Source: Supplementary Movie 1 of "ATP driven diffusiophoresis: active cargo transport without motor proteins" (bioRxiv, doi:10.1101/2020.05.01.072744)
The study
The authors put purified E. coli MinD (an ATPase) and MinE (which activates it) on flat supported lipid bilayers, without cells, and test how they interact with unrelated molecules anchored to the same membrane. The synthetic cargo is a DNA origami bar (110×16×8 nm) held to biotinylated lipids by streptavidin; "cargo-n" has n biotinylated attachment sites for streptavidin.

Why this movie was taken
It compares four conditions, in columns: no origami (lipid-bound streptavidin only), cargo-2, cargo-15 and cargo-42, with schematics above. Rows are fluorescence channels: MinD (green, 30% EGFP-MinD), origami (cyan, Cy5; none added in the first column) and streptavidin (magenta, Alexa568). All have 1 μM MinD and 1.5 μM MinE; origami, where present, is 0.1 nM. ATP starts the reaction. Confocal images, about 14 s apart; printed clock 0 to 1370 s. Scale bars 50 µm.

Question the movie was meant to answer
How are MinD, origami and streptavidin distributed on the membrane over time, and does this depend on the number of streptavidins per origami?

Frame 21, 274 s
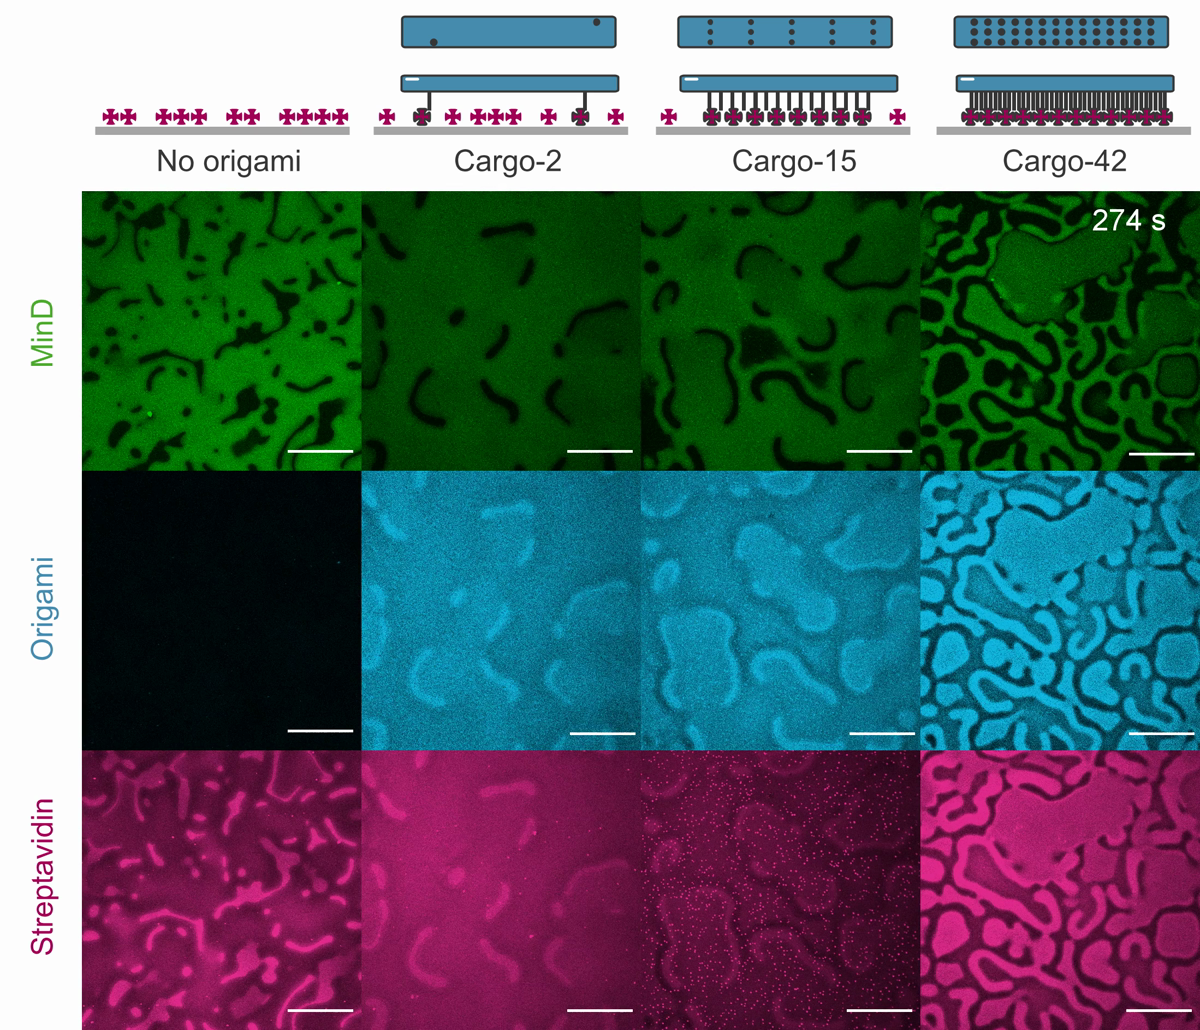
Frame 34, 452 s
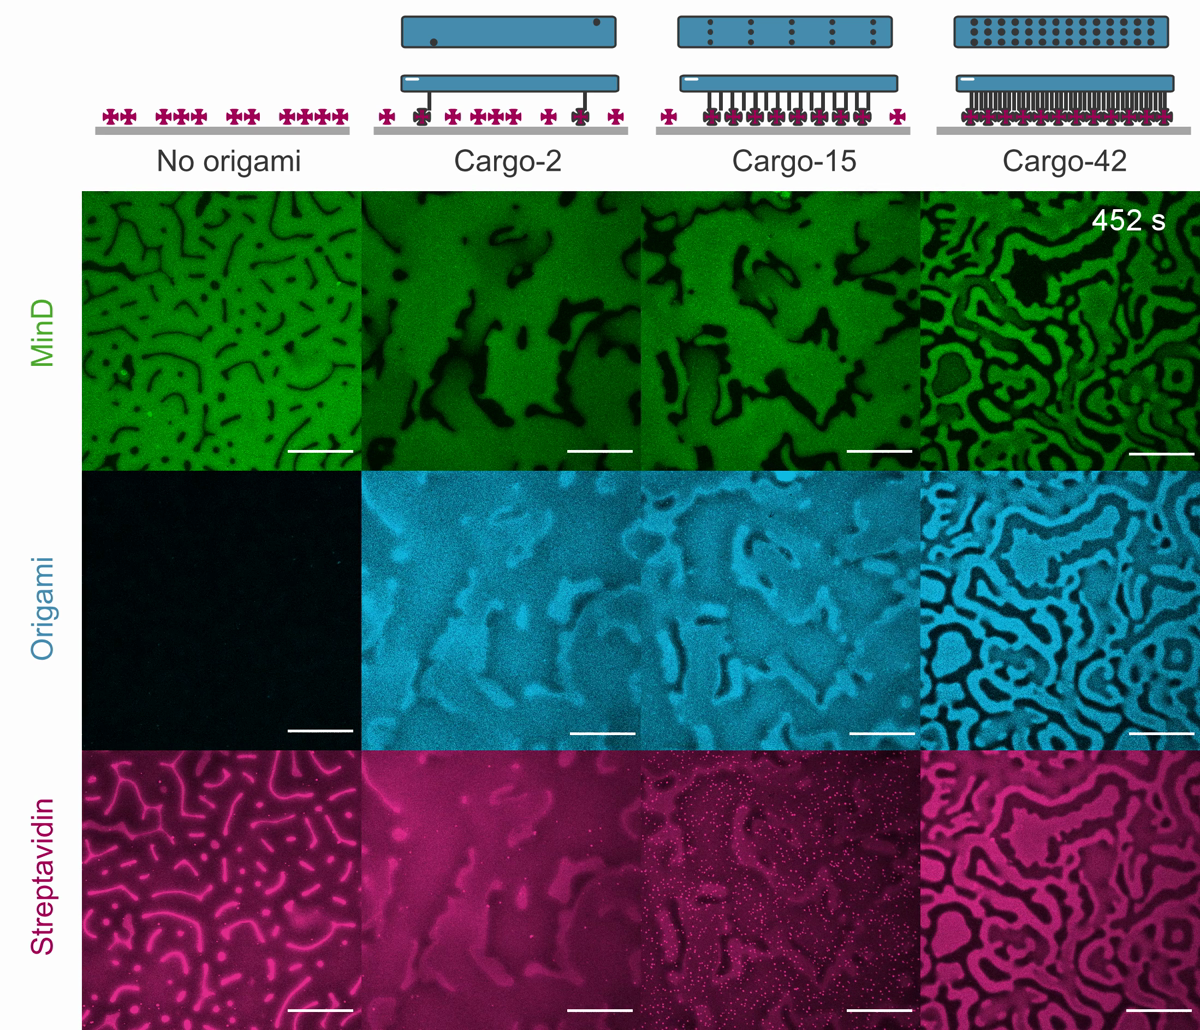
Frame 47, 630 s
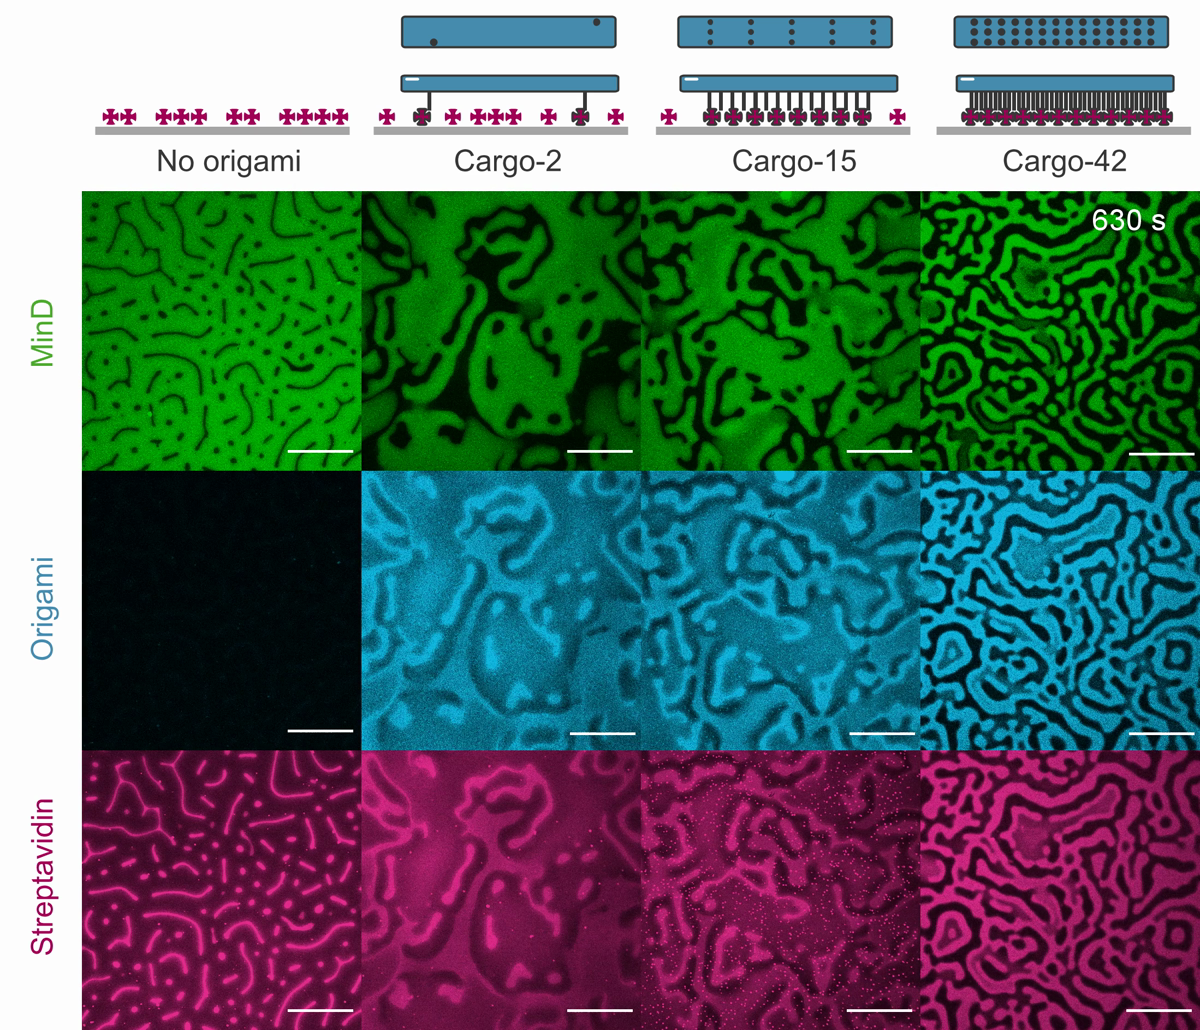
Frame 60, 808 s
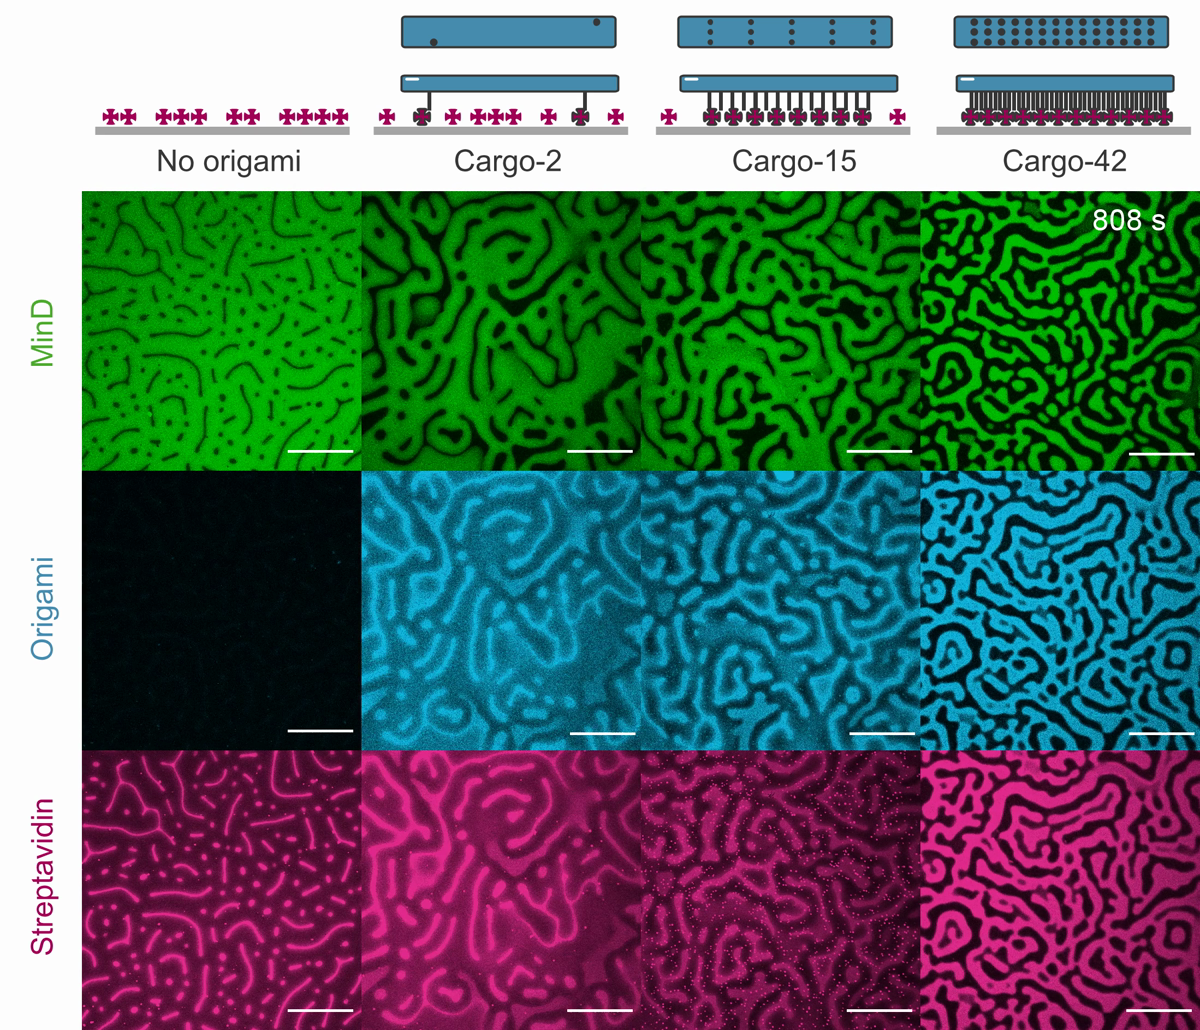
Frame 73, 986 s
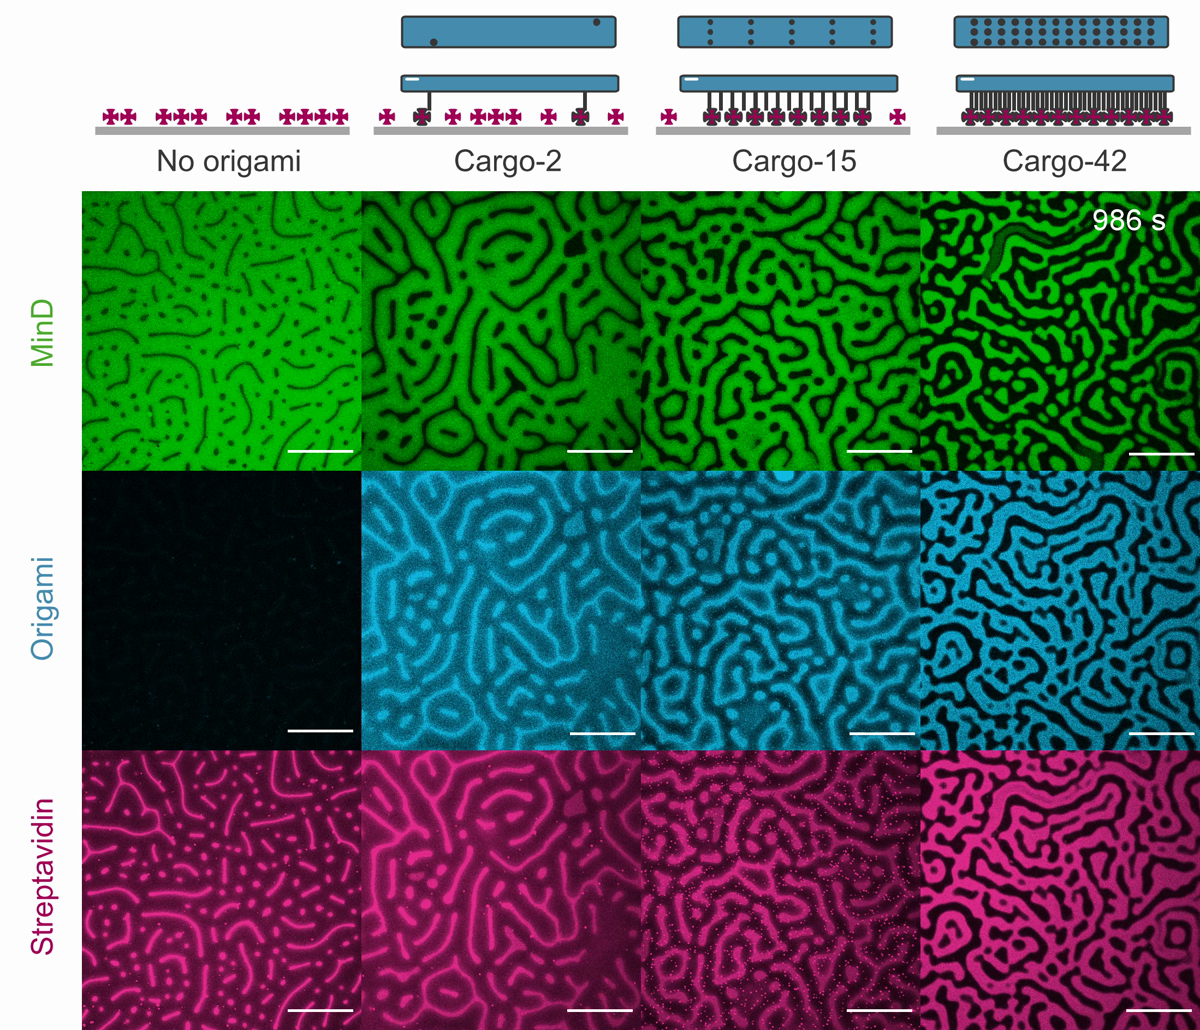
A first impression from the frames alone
MinD occupies cargo-rich membrane in a second, weaker state that does not sort cargo. Frames: in cargo-42, MinD on the membrane seems to have two levels, dense strips that clear origami and a weaker diffuse layer on cargo-rich membrane that leaves it almost unchanged. The weak layer fills the large island at about 232-300 s and again from about 465 s, then returns as weak waves along cargo-rich bands from about 822 s and from about 1191 s (about a third of strip level in the notes; one front about 0.6 um/s). Inference: a simple rule of more MinD, less cargo fails. The weak state could be MinD with a different MinE ratio, too small a lateral gradient to push cargo, or coverage below a crowding threshold. It could also be MinD bound among dense streptavidin, unable to pack into its dense form.

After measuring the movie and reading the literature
MinD covers cargo without clearing it at once
In one field with the largest DNA-origami cargo, MinD repeatedly covered cargo-rich membrane while most of the cargo stayed put for a minute or more; this MinD is not a separate weak state, because its brightness varies continuously and the same areas are later sorted.

The causes below are untested: MinE is invisible, nothing was titrated, the direct test of gradient-driven transport was inconclusive, and there is one cargo-42 field.

MinD does sit on cargo-rich membrane without clearing it at once. In the cargo-42 column a large island fills with MinD between frames 18 and 25, empties and refills, while cargo stays at about 1.15-1.25 of the mean. At frame 24 island and strips hold almost equal MinD (105 and 112) but cargo of 1.15 and 0.52. A rule of 'more MinD, less cargo' therefore fails while the pattern forms. Sharp fronts and dark phases rule out solution signal. The exception is partial: of four patches followed, two kept their cargo and two lost 11-15% under even MinD.

This is not shown to be a second state. Island MinD rises continuously, comes close to strip level early, and is lower in later fills, down to 0.35-0.38 in about four late waves. Nor is it unable to sort. The big island, uniform at frame 24, is fully divided into MinD and cargo by frame 100 (r -0.98, one of one tested), and the single late band measured gains a shallow cargo groove, partly a new MinD spot.

Cargo that lingers tends to lie far from MinD-dark membrane: at matched MinD the farthest bin holds more cargo than the nearest in 11 of 16 sampled frames, and in 9 of 13 of Movie 3. Most exceptions are late, in sorted strips. With published cargo-42 diffusion of 0.06 um2/s, slow emptying of a wide interior is expected. This fits the authors' gradient-friction model, but local MinD level predicted cargo change better than my gradient term did, so the law is inferred, not shown.

A second pattern is weaker than I first wrote. Newly filled cargo-42 membrane has dimmer MinD where cargo is denser: rho -0.83 over 123 non-independent events, and -0.76, -0.63 and -0.45 within windows. It drops to -0.43 after allowing for time and edge distance and to -0.16 three frames later. Cargo-2 shows an equal early drop, and one cargo-poorer patch was dimmer than the richer island. Crowding, unfinished filling and EGFP quenching by labelled streptavidin all remain possible. The preprint's supplement argues against cargo altering MinDE binding, from whole-image means.

Verdict: a real, transient exception to the text, probably explained by slow cargo and the paper's own mechanism. Fig. S1d shows the island without comment. Figs 5, S2-S5 and S7-S9 and the journal version were not seen.

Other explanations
1) Two distinct MinD states (MinE ratio or packing): levels drift continuously, but MinE is unseen, so not excluded; 10%. 2) For (B), MinD still filling: time correlates with fill at -0.79 and the partial falls to -0.16 at lag 8; 30% as main cause. 3) For (B), EGFP dimmed by energy transfer to Alexa568-streptavidin: not excluded; Movie 3 has unlabelled streptavidin and contains pixels at strip-level MinD with cargo up to 1.41 of mean (95th percentile of the matched band, frame 25), which leans toward this rival or toward its lower cargo-42 amount; 20%. 4) For (A), simple rule 'cargo loss tracks MinD level and elapsed time': regression favours it over the gradient term; 25%. 5) Out-of-focus or solution MinD: rejected; sharp borders, moving fronts, and dark membrane in the same frames. 6) Display scaling, vignetting, bleaching: frame brightness flickers and Cy5 fades; within-frame comparisons limit this, but a regional illumination effect may contribute, for example in the square near the right edge. 7) MinD bleed-through into the cargo channel would give positive covariation; MinD and cargo are negatively correlated in the island.

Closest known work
Nearest: source preprint 10.1101/2020.05.01.072744 (opened): same movie, gradient-friction model, MinD contrast changed by cargo. Left as new: the description of transient MinD cover over cargo-42 and the graded dimming, in one field. PMC6158289, Ramm 2018 (opened, passages): MinDE waves as a moving diffusion barrier that carries streptavidin, and lowers mCh-MTS under MinDE; same actors, MinD acting on cargo; the passages read do not report dense anchored cargo lowering MinD. PMC8155659, PMC9177070 and PMC9262947 were not opened (openings): Min wave modes without cargo, and Min waves patterning FtsA-anchored FtsZ. Searches for the journal version and later friction theory returned nothing relevant, so that literature is unchecked.

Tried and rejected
Stable second MinD peak on cargo-rich membrane: not found. Gradient-flux regression: inconclusive and weaker than MinD level. Late-wave event average: no cargo change for about 3 frames, then -0.046 (SEM 0.010) after 7 frames; events overlap and come from about 4 waves. First band analysis crashed and was rerun with a looser mask. Late waves after frame 80 on cargo-rich pixels: cargo-42 up to 3.3%, cargo-2 and -15 almost none. My first draft claimed that dimming is specific to cargo-42 and that even MinD leaves cargo unchanged; both are withdrawn. Not run: fill against cargo in Movie 3, streptavidin-channel check, a second cargo-42 field.

